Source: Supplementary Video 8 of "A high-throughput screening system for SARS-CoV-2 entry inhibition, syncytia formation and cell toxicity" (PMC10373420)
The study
The authors build a human cervical cancer cell line (SiHa) to test compounds against a BSL-2 virus: vesicular stomatitis virus carrying the SARS-CoV-2 Spike protein in place of its own envelope protein, with an EGFP reporter.

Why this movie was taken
It is one of a set of time-lapses, with uninfected and infected controls, of natural products from the screen. Virus was mixed with Scillaren A (a cardiac glycoside; apparently about 0.41 µM) for 1 h, put on the cells for 1 h, then replaced with fresh medium. Panels: top left, ACE2-Cerulean (blue, the virus receptor, at the membrane); top right, EGFP (green, infected cells); bottom left, H2B-mCherry (red, nuclei; used to score condensation or fragmentation); bottom right, merge. Confocal, 20X objective with 2X zoom, one frame per hour. The caption gives 4 to 24 h post-infection; the printed clock runs from about 0 to 21 h, apparently from the start of imaging. Scale bar 50 µm.

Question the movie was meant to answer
With Scillaren A, do cells become infected, do they fuse into multinucleate cells (syncytia), and if so when?

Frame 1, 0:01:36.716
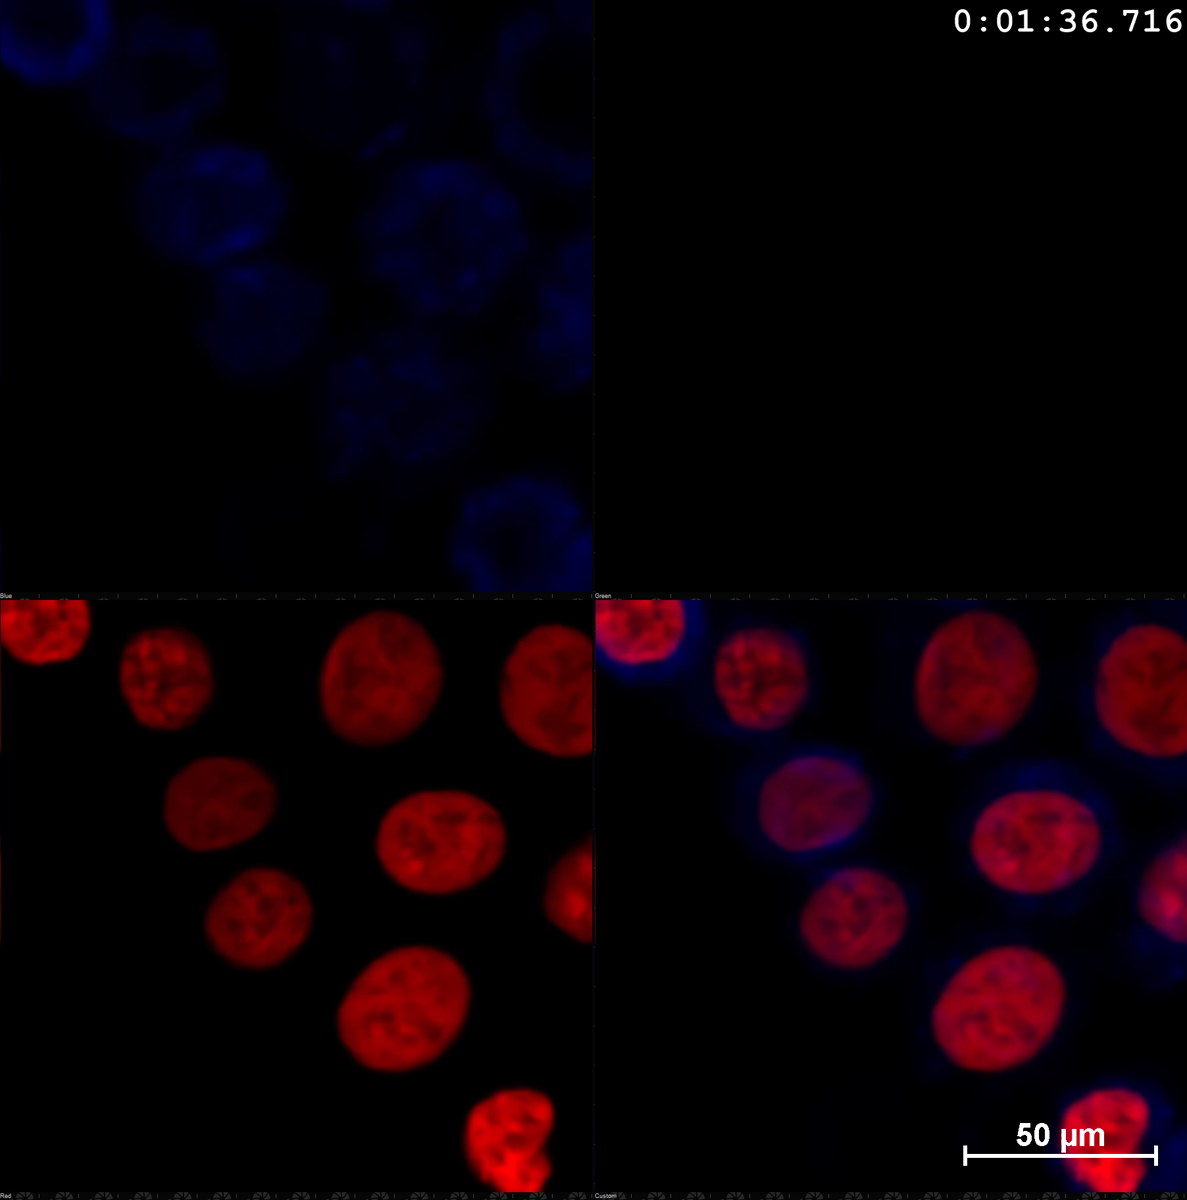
These SiHa cells carry the two things the assay needs: ACE2-Cerulean, the receptor that Spike binds, and H2B-mCherry, which marks chromatin. In this type of virus, Spike binding to ACE2 and cleavage by host proteases drive membrane fusion. The VSV polymerase then transcribes the genome in the cytoplasm, so EGFP reports viral gene expression, not just attachment. New Spike reaching the cell surface can engage ACE2 on neighbours and fuse them into syncytia. Scillaren A inhibits the Na+/K+-ATPase; in other human cells, cardiac glycosides lower intracellular K+ and depress protein synthesis. It could therefore limit infection at entry or later, or harm the cells themselves, and a lack of EGFP alone would not separate these.

At this point, about 4 h post-infection by the caption, no cell shows detectable EGFP, which fits either blocked infection or a reporter that has not yet accumulated. About ten nuclei, some cut by the field edge, lie well apart, each in its own faint, uneven ACE2 halo, so there is no sign of fusion. Most are smooth ovals with textured interphase chromatin and dark patches, probably nucleoli. One brighter, indented nucleus deserves watching, but it is not fragmented, and its shape alone does not show death.

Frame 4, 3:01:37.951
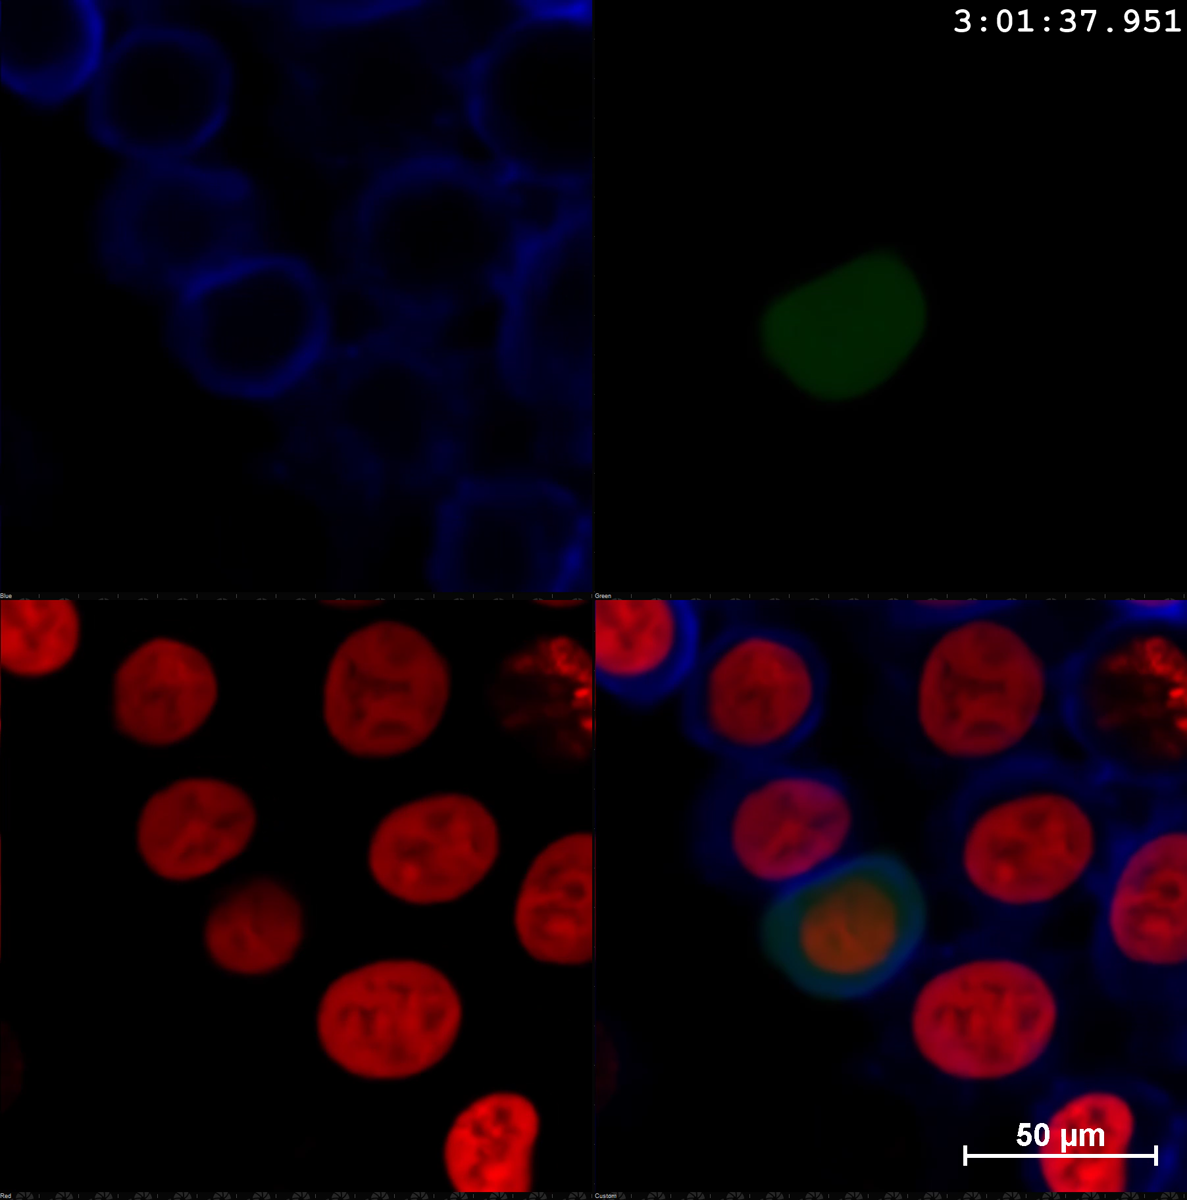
One cell has been infected despite Scillaren A: EGFP is barely detectable at clock 1 h, faint at 2 h and clear by 3 h, about 7 h post-infection by the caption. Spike-driven entry, viral transcription and translation must therefore all have worked in this cell, so any block is incomplete. EGFP fills cytoplasm and nucleus, as expected for a small protein that diffuses through nuclear pores. It stops at this cell's ACE2-marked border, even against the touching neighbour, and surrounds a single intact nucleus, so there is no sign of fusion yet. The other cells remain EGFP-negative, whether uninfected, delayed or inhibited.

One EGFP-negative cell at the field edge reorganises its chromatin quickly: its smooth nucleus becomes indented at 2 h, then bright, partly radial clumps inside a rounded ACE2 rim at 3 h. This could be entry into mitosis or death-related fragmentation; the next hours should tell. The indented nucleus noted earlier remains intact.

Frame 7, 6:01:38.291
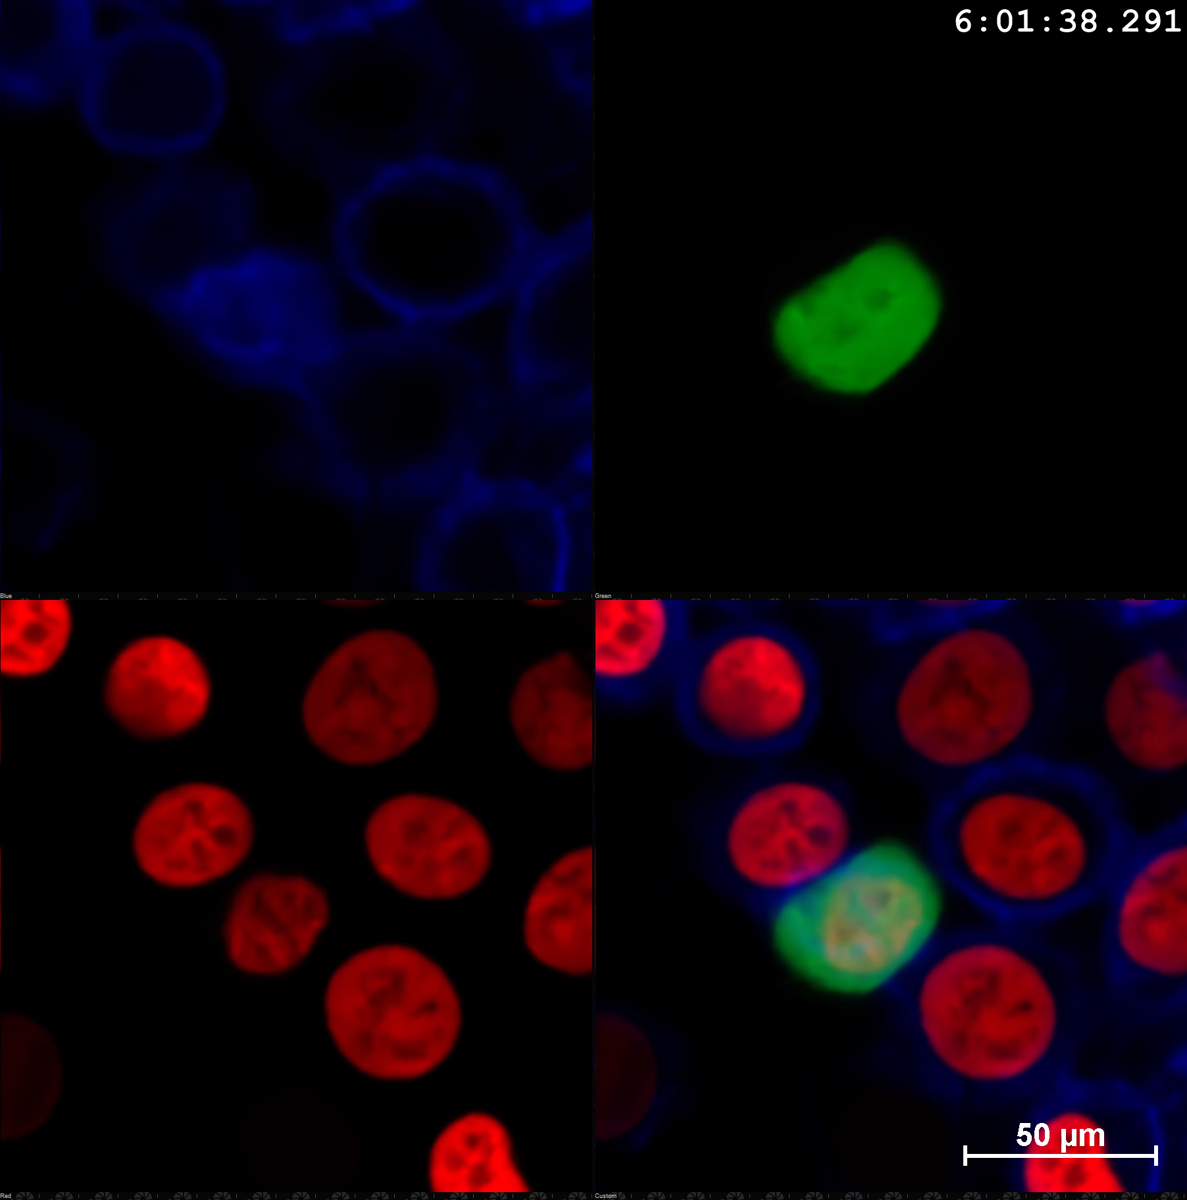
The infected cell keeps making viral gene products: its EGFP rises at every hourly frame to 6 h, about 10 h post-infection by the caption. Scillaren A has therefore not shut down protein synthesis in this cell. EGFP still stops at its border, around a single nucleus, and no second cell has become positive, so neither fusion nor visible spread has begun.

The cell itself is changing. By 6 h its nucleus is angular and coarsely textured, but not fragmented. Its ACE2-Cerulean signal rises inside the cell in step with EGFP until it hides the rim, and at 6 h it is as strong over the nucleus as at the border. A membrane receptor should be kept out of the nucleus, so EGFP bleed-through or signal from above and below the focal plane probably explains much of this. New Spike retaining ACE2 inside the cell is possible but not shown.

The cell with clumped chromatin probably divided: a smooth nucleus lies there by 4 h and persists, which argues against fragmentation, although no sister is visible. One EGFP-negative nucleus grows brighter and smoother within a round ACE2 rim, possibly early condensation or a focal change.

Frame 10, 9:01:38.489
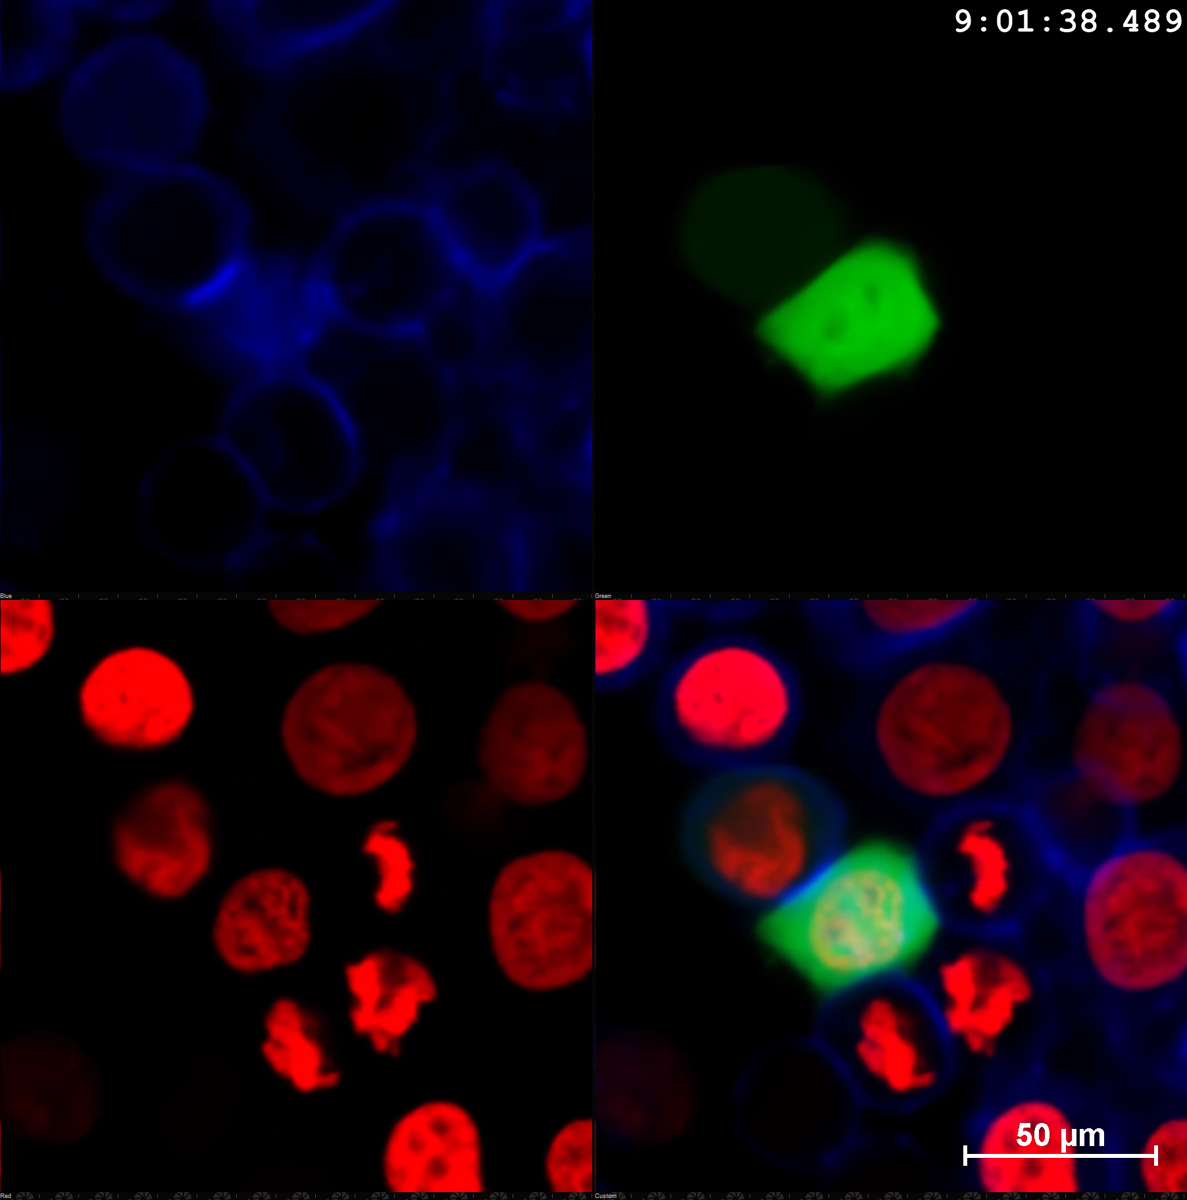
Infection has probably reached a second cell: the neighbour touching the infected cell shows a trace of EGFP at clock 8 h and a dim, uniform signal at 9 h, about 13 h post-infection by the caption. A sharp EGFP step persists at their border, whereas an open fusion pore should let EGFP mix, so separate infection fits better than a syncytium. In the untreated infected movie, fusing cells share one EGFP pool by 8 h. The new infection could be local spread or a delayed first infection. ACE2 is strong at their contact, but already was at 2–3 h; two apposed membranes explain that without Spike. The neighbour's nucleus is patchy at 9 h, perhaps partly out of focus.

EGFP-negative cells are dividing despite Scillaren A. One condenses its chromosomes by 7 h and separates them into two masses by 8 h, which are irregular but not reformed nuclei at 9 h. Another forms a compact chromatin bar by 9 h, in metaphase or later. A dim cell at the opposite field edge goes from clumped chromatin at 7 h to a smooth nucleus at 8 h, so prompt decondensation is possible here. The first infected cell brightens further, and its chromatin coarsens into a network without fragmenting.

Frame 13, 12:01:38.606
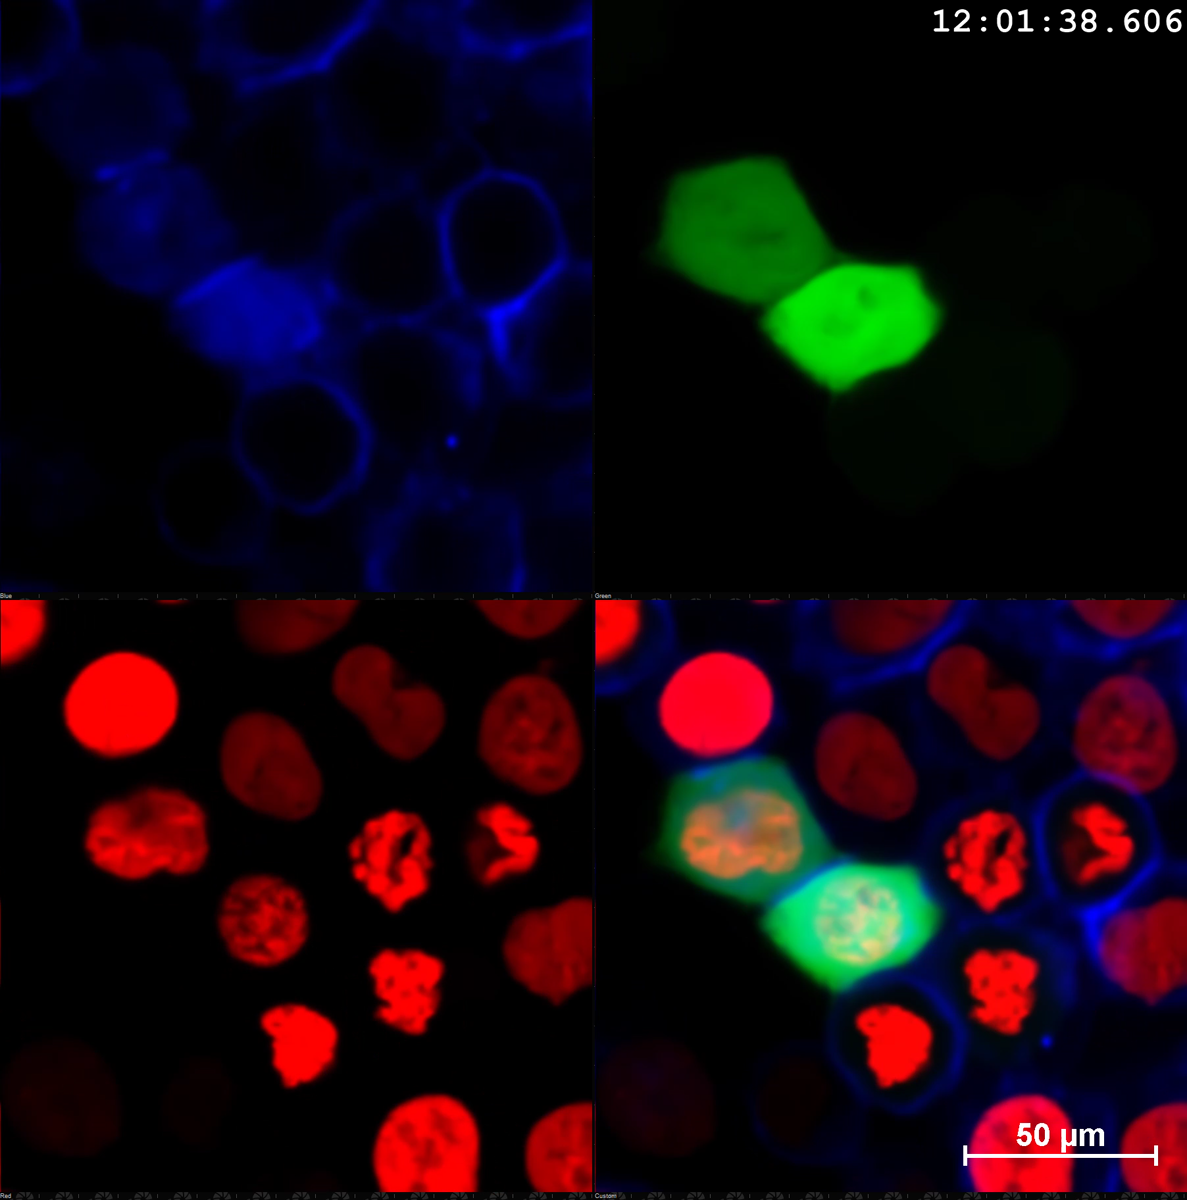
Infection is showing in more cells, still without fusion. The second cell's EGFP climbs each hour to 12 h (about 16 h post-infection by the caption) but stays at about half its partner's, so a membrane still separates them. Its interior ACE2 signal also rises with EGFP, as in the first cell, and again over the nucleus, so bleed-through remains likely and ACE2 retention unproven.

Two division outcomes now contrast. The cell above the infected pair starts condensing at 10 h, has two separated chromosome plates at 11 h and smooth daughter nuclei at 12 h, one of them bilobed. A cell at the field edge, EGFP-negative like those daughters, goes from clumped mitotic chromatin at 11 h to a smooth nucleus at 12 h. Scillaren A therefore does not block mitotic exit in these cells. The two masses that separated at 8 h remain clumped after four hours, as do the earlier bar and its probable sister, which came into view beside it at 10 h.

These four cells show barely detectable EGFP by 11–12 h, so they are probably infected. Their chromatin was already failing to decondense before EGFP could be seen, so early infection, drug stress or both could be responsible. Each still holds one chromatin mass.

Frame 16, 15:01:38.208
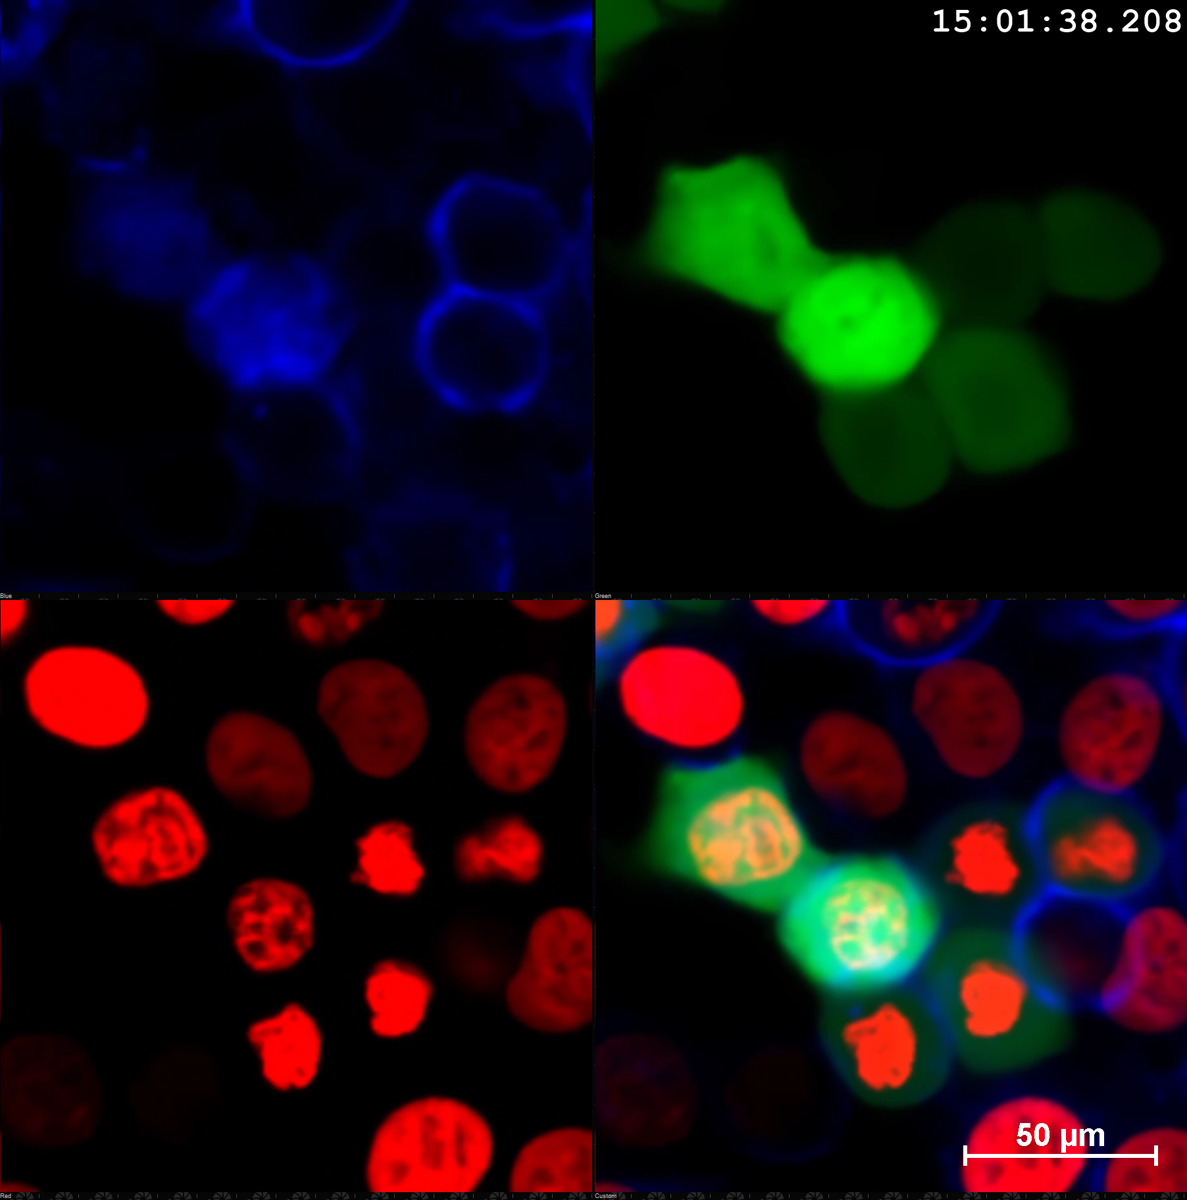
Viral gene expression is now unmistakable in the four cells with clumped chromatin: their EGFP climbs every hour to 15 h (about 19 h post-infection by the caption), confirming that they are infected. Each holds a different EGFP level up to its own border and one chromatin mass, so even the probable sisters have not fused. The second infected cell also remains a step below the first, which has rounded up since 13 h. Another infected cell appears at the field edge by 13 h, away from this cluster.

The chromatin of the four stays condensed, some masses even tightening, hours after separation. Meanwhile an EGFP-negative daughter's bilobed nucleus smooths into an oval by 14–15 h. That contrast suggests infection, but does not rule out the drug: under proscillaridin, a related cardiac glycoside, two daughters with almost no EGFP stay clumped from 7 h to the end of their movie, whereas daughters in the uninfected control rebuild smooth nuclei in about an hour. VSV matrix protein binds Rae1 and Nup98 (PMC3460625), and Rae1 also acts at the spindle and checkpoint, so a viral route is plausible but untested here. The first two infected nuclei coarsen further into open networks, probably virus-induced damage, but remain unfragmented.

